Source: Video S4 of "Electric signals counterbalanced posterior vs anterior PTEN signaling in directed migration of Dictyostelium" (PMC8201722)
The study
The authors apply direct-current electric fields to Dictyostelium cells of different genetic backgrounds, film them, and test what the phosphatase PTEN does in the cells' migration response to the field (electrotaxis).

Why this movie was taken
It is part of the basic description of PTEN localisation in a field, without the actin inhibitor used in the next movie. Cells express human PTEN fused to GFP (greyscale; brighter means more PTEN-GFP). Whether the host strain here is wild type or pten-null is not stated. Cells were starved, pulsed with cAMP for 5 h, and, for the GFP imaging, pretreated with MG132 to block proteasomal degradation. Single panel, fluorescence. The printed arrow runs from + (anode, left) to - (cathode, right) and marks the field direction. The methods give 20 s per frame; there are 31 frames and no printed clock. Field strength for this movie, the moment of switch-on and the scale are not stated.

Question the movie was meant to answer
How is PTEN-GFP distributed in cells exposed to an electric field, does this change over time, and how does it relate to each cell's shape and movement?

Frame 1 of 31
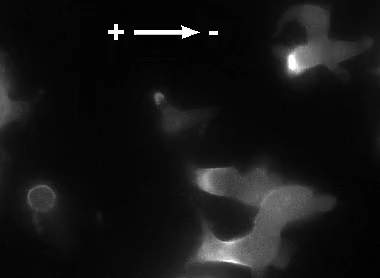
These are starved, cAMP-pulsed Dictyostelium cells, which crawl by pushing out actin-rich pseudopods at the front and contracting at the rear. From other work, PI3K makes PIP3 at the front, while PTEN, held on the membrane at the back and sides partly by binding PIP2 [PMC7048775], converts PIP3 back to PIP2 and confines protrusion to one end. Dictyostelium usually migrates toward the cathode, so the experiment asks whether a field sets this PTEN asymmetry along its axis.

Several cells are already polarised. PTEN-GFP is concentrated at the anode-facing end of the upper cell, of the small central cell and of the upper cell in the lower group, whereas their cathode-facing extensions carry only diffuse, probably cytosolic, signal. The large lower cell concentrates PTEN along concave edges in its anode-side part, and its cathode-side lobes lack such a rim. Narrow bands at the edge suggest membrane recruitment rather than just thicker cytoplasm, though the brightest end could include some thickness effect. One rounded cell has PTEN round most of its periphery, but the rim is strongest on the side toward the anode-edge cell and weak opposite, where two small bright bodies lie just outside it. Even this cell is not fully symmetric, and its asymmetry runs mainly across the field.

Because switch-on time is unknown, this one frame cannot separate field-induced polarity from pre-existing polarity, nor show which way the cells are moving.

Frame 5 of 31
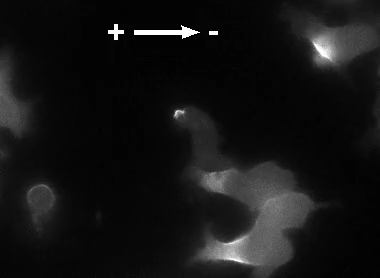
The PTEN-rich ends now prove to be trailing ends: over about 80 s, cells protrude from PTEN-poor membrane and draw the PTEN-rich end behind them. The upper cell merges most of its competing pseudopods into one broad cathode-facing front while its rear advances the same way, although a dim extension is starting anode-ward from beside the PTEN. Its PTEN cap persists but reshapes into an oblique band along the retracting edge, so PTEN seems to be maintained at the back as the membrane there remodels. A small dimmer lobe lies just outside the band, so the band may be a fold or inner edge rather than the true outer margin.

The small central cell separates cell polarity from field direction. Its front swings roughly perpendicular to the field and reaches the rear of the upper cell in the lower group, yet PTEN stays at its crumpled tail. It may be following cAMP from that neighbour, as in streaming, but a random turn is possible.

The large lower cell withdraws a cathode-side projection to a thin remnant and widens a lower lobe, while PTEN stays on its concave edges, probably limiting protrusion there. The rounded cell keeps its peripheral PTEN, still strongest across the field rather than along it.

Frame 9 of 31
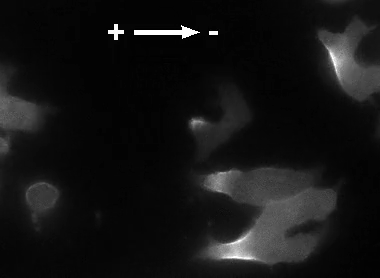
The cells keep renewing protrusion on PTEN-poor membrane, while PTEN follows membrane that becomes side or rear. The upper cell lengthens its dim anode-ward extension and then shortens it to a corner, while sending a pseudopod sideways from the other end of its PTEN band. This pseudopod begins with little PTEN, but within about 40-60 s the band extends along its anode-facing flank, as the cell opens into two cathode-side arms. PTEN is probably recruited there as protrusive signalling subsides. Elsewhere, PTEN binding spreads from the border of a PTEN-rich area [PMC3199247], and lateral spread of bound PTEN is also possible.

The small central cell splits its front, withdraws the anode-pointing branch beside its neighbour and enlarges the cathode-side one, still dragging its PTEN-rich tail. That weakens my streaming suggestion and fits field-biased pseudopod selection, without proving it.

The large lower cell turns a thin projection into a broad cathode-side lobe and extends a second below it, while its PTEN-rich rear hardly advances. The concavities between the lobes, and between the upper cell's arms, lack PTEN rims, so concave shape alone does not recruit PTEN. The rounded cell briefly puts out a thin cathode-side process, which is gone within 20 s and leaves only a slight bulge there, so this is a false start rather than a lasting front.

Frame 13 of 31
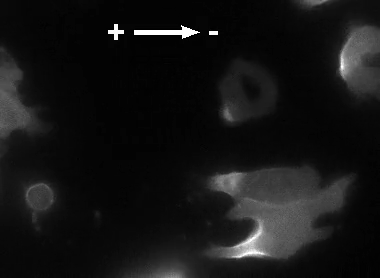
The cells keep protruding where PTEN is sparse, and the large lower cell now shows that this rule is not simply set by the field. Within about 40 s it fills most of the PTEN-free notch between its cathode-side lobes, then pushes out new cathode-side projections. It also sends a PTEN-poor lobe toward the anode, along the underside of its neighbour. Contact may guide this lobe. The rest of that concave edge does not fill in, and its PTEN band lengthens up to the lobe's base, consistent with PTEN, or the rear state it marks, confining protrusion.

The small central cell absorbs its lower branch and grows a cathode-side arm beside its upper one. The two arms curve together into a ring, probably around bare substrate, while PTEN stays at the anode-side tail, so one rear persists through repeated changes of front.

The upper cell draws in its anode-side corner and rounds up, its PTEN band now facing the anode more squarely. The isolated round cell absorbs its cathode-side bulge and shrinks slightly; its PTEN rim remains uneven, strongest on the side toward the anode-edge cell and barely above the cytoplasm on the opposite side.

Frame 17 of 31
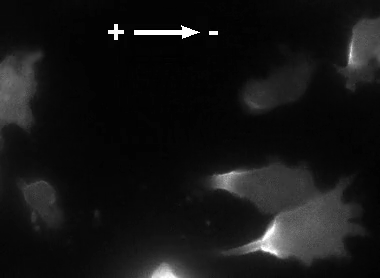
The large lower cell resolves its competing protrusions into a single front-rear axis. It withdraws the anode-directed lobe beneath its neighbour within about 40 s, before that lobe gains a clear PTEN rim; PTEN then lines the shortened edge up to the cell contact. Here PTEN probably consolidates a rear rather than triggering retraction, though 20 s sampling could miss brief recruitment. The PTEN-lined edges close in around a thin tail while the cathode-side notch fills and new projections form there. Its neighbour bulges into the vacated space but keeps its PTEN-rich tail.

The small central cell's ring opens and it stretches a long arm toward the cathode, which then shortens and broadens. Its rear follows, with PTEN spread into a fainter arc.

The upper cell advances too, yet sends PTEN-poor projections from beside its PTEN band on the anode side, so field bias is not absolute. The round cell starts to spread: its main lobe, PTEN-poor and partly cathode-ward, breaks out where the rim had been weakest, and a thinner one points toward the anode, while the stronger rim persists. This fits PTEN-poor membrane being permissive for protrusion, though the thin process from the stronger side shows it is only a tendency.

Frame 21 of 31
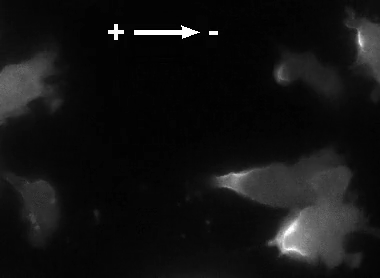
The large lower cell now completes rear retraction: its PTEN-lined edge advances steadily, while its thin tail persists for about 60 s and then shortens to a stub within one 20 s step. Myosin contraction and release of an adhesion probably explain this. PTEN gathers into a cup around the new rear, while a PTEN-poor arm curls from its front and broadens over or under the neighbour's front. The neighbour protrudes past it, and its narrowing PTEN-rich tail creeps cathode-ward by about a tenth of the cell's length, roughly half as far as the large cell's rear. A PTEN-marked rear can therefore advance slowly as well as by sudden release.

The small central cell steers again: it withdraws a perpendicular branch and grows a new cathode-side front. Its faint PTEN arc compacts into a distinct anode-facing crescent as the rear advances, suggesting reinforced rear identity.

The formerly round cell weakens my suggestion that protrusion there was partly field-directed. Its main lobe grows roughly across the field and spreads over the two bright bodies beside it, which had not moved on the substrate. They now look like spots inside its anode-side edge but are not PTEN recruited there. A thin extension points toward the anode, and the rim fades, with a PTEN patch still on its cathode-facing side.

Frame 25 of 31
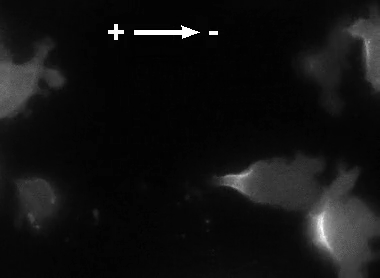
The large lower cell completes its rear: within 20 s it absorbs the tail stub, and by 80 s the PTEN cup has become one smooth arc facing the anode, probably because contraction rounds the rear once adhesion is lost. The rear advances about half as far again as in the previous 80 s. A dim margin outside the arc may be a rear bulge lifted off the substrate. Its front briefly encloses a ring, then fills it.

Where fronts overlapped, this cell and its neighbour both withdraw within about 40 s; the large cell then extends a new arm cathode-ward into the gap. This fits contact inhibition, but chance is possible. The neighbour's front retracts without a PTEN rim, so retraction need not involve visible PTEN recruitment, while its PTEN-rich tail keeps creeping cathode-ward, about a fifth as far as the large cell's rear.

The small central cell branches across the field, and one branch meets the upper cell's anode-ward extension. Its crescent dims to a faint spot within 20 s as its outline blurs, so defocus may explain much of the fading and loss of rear identity is not shown. The upper cell keeps its PTEN band yet extends anode-ward beside it. The formerly round cell retracts its extensions and becomes compact, keeping a faint rim and a cathode-side PTEN patch; its anode-side bright spots are the bodies it covered.

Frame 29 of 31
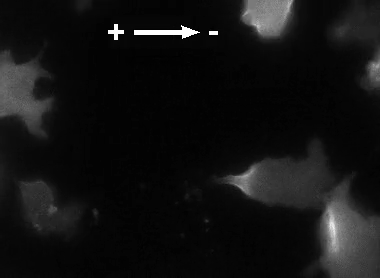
The large lower cell carries its PTEN-marked rear toward the cathode, more slowly than while its tail was releasing. The arc straightens across the field axis but now lies inside a clear dim margin, supporting a rear that bulges or folds over the substrate. Its forward arm narrows to a spike, and a dim anode-ward process appears beside the arc's far end.

Its neighbour refills the gap within about 20 s and meets that arm again, so the earlier withdrawal was not lasting contact inhibition. By 60 s it redirects growth into a PTEN-poor pseudopod across the field, perhaps deflected by contact, while its PTEN-rich tail creeps forward only a few percent of the cell's length. Front dynamics and rear advance thus remain separable.

The small central cell withdraws the branch pointing away from the upper cell and moves off along the other, a faint PTEN spot trailing. The upper cell withdraws its anode-ward extension as its PTEN-rich rear crumples and follows cathode-ward. The formerly round cell spreads first toward the anode, then extends a dim, mainly cathode-side lobe. One overrun body is apparently carried through it to the lobe's base, beside or merging with the PTEN patch, so that bright spot is probably cargo and not simply PTEN on membrane.

A newcomer advances across the field behind a broad, dim lamella-like margin, then loses it within 20 s, leaving a narrower body.

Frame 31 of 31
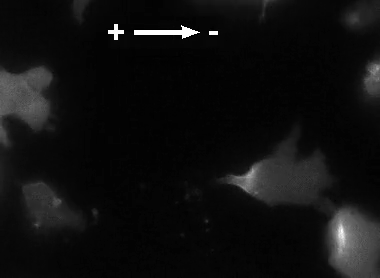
The large lower cell keeps moving its PTEN-marked rear cathode-ward. It withdraws its side spike over about 40 s and the anode-ward process faster, and becomes rounder, while the PTEN arc shortens but still faces the anode. Contraction of the rear probably contributes.

Its neighbour again separates front dynamics from rear advance. Within 20 s it starts a new PTEN-poor pseudopod nearer its tail and lengthens it across the field, while the older one beside it shrinks. It also sends a thin process to the large cell's retreating rear, renewing contact. PTEN stays on the narrow anode-side tail, which has crept cathode-ward by about 40% of the cell's length since the first frame, roughly a third of the large cell's rear displacement.

The anode-edge cell rounds its cathode-side projections into blunt lobes without PTEN rims. The formerly round cell fills out a cathode-side lobe beside the bright spot at its base, a thin rim remaining on the opposite side. The bright newcomer leaves across the field, trailing a strand.

Overall, PTEN marks established rears more consistently than the field axis. Many rears face the anode, but without a known pre-field period, the movie cannot show that the field put PTEN there.

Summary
Crawling Dictyostelium cells renew protrusions on PTEN-poor membrane while PTEN-GFP marks rears and some sides. In other work, PTEN degrades PIP3 there, confining protrusion. Several cells are already polarised at 0 s, with PTEN toward the anode, and these rears trail by 80 s. The upper cell's PTEN band extends along a new flank within about 40-60 s, by 160 s. The small central cell repeatedly replaces its front yet travels cathode-ward; its rear PTEN is clear to 400 s, then dims to a faint trailing spot as the cell blurs.

The large lower cell resolves competing lobes into one axis by 320 s. Its thin tail shortens to a stub by 400 s and is absorbed at 420 s. By 480 s PTEN forms one anode-facing arc, which the cell carries cathode-ward until 600 s, fastest between about 320 and 480 s. Its neighbour's PTEN-rich tail creeps cathode-ward throughout, by about 40% of a cell length, roughly a third of the large cell's rear displacement. The round cell's PTEN rim is uneven from the start; after a brief cathode-side process at 140 s, its main lobe breaks out from about 280 s where the rim was weakest. Myosin contraction and adhesion release probably drive rear retraction, but neither is labelled.

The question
The movie answers this partly. In the clearly polarised cells, PTEN-GFP lies at rears and some flanks, mostly facing the anode, while cathode-side fronts lack rims (frames 1, 9, 17, 25, 31). The distribution changes as bands lengthen, compact or fade with shape and movement. PTEN follows a cell's rear more closely than the field: the round cell's rim is graded mainly across the field (frame 1), and the upper cell protrudes anode-ward beside its band (frames 7, 17, 25). Cathode-ward movement fits electrotaxis, but without a known pre-field period, field reversal or no-field control, this movie cannot show that the field caused movement or PTEN polarity. In the paper's latrunculin-washout movie, two cells with near-uniform PTEN rims gain anode-side PTEN by its 180 s label under the field, which supports a field effect. Few cells are visible here.

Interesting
1. Lobes retract without a visible PTEN rim (large cell, 240-280 s; neighbour, about 400-440 s). Visible PTEN recruitment may be unnecessary for retraction and instead stabilise established rears. Moderately sure; 20 s sampling could miss brief recruitment. Image PTEN, PIP3 and actin every 1-2 s by TIRF, and repeat in pten-null cells.

2. The neighbour's PTEN-rich tail creeps slowly and steadily while its front protrudes and retracts, whereas the large cell's rear speeds up around the sudden shortening of its thin tail. PTEN marks both rears, so it does not by itself set how fast a rear advances; adhesion or myosin may. Sure of the behaviour, unsure of the cause. Combine myosin II-RFP with traction imaging, and alter adhesion or myosin.

3. The large cell's PTEN arc lies inside a dim margin, clear from about 440 s. The rear may fold or bulge over the substrate, so the arc may not be the true cell edge; the upper cell shows a similar lobe outside its band at 60-120 s. Fairly unsure; defocus could contribute. Test with a membrane marker and confocal z-stacks.

4. The round cell runs over two bright bodies that had lain still on the substrate, and later appears to carry one to its cathode side. Not every bright spot is therefore PTEN on the cell's own membrane. Fairly sure of the bodies, less sure of the carrying. Label the surface or add a fluid-phase dye.

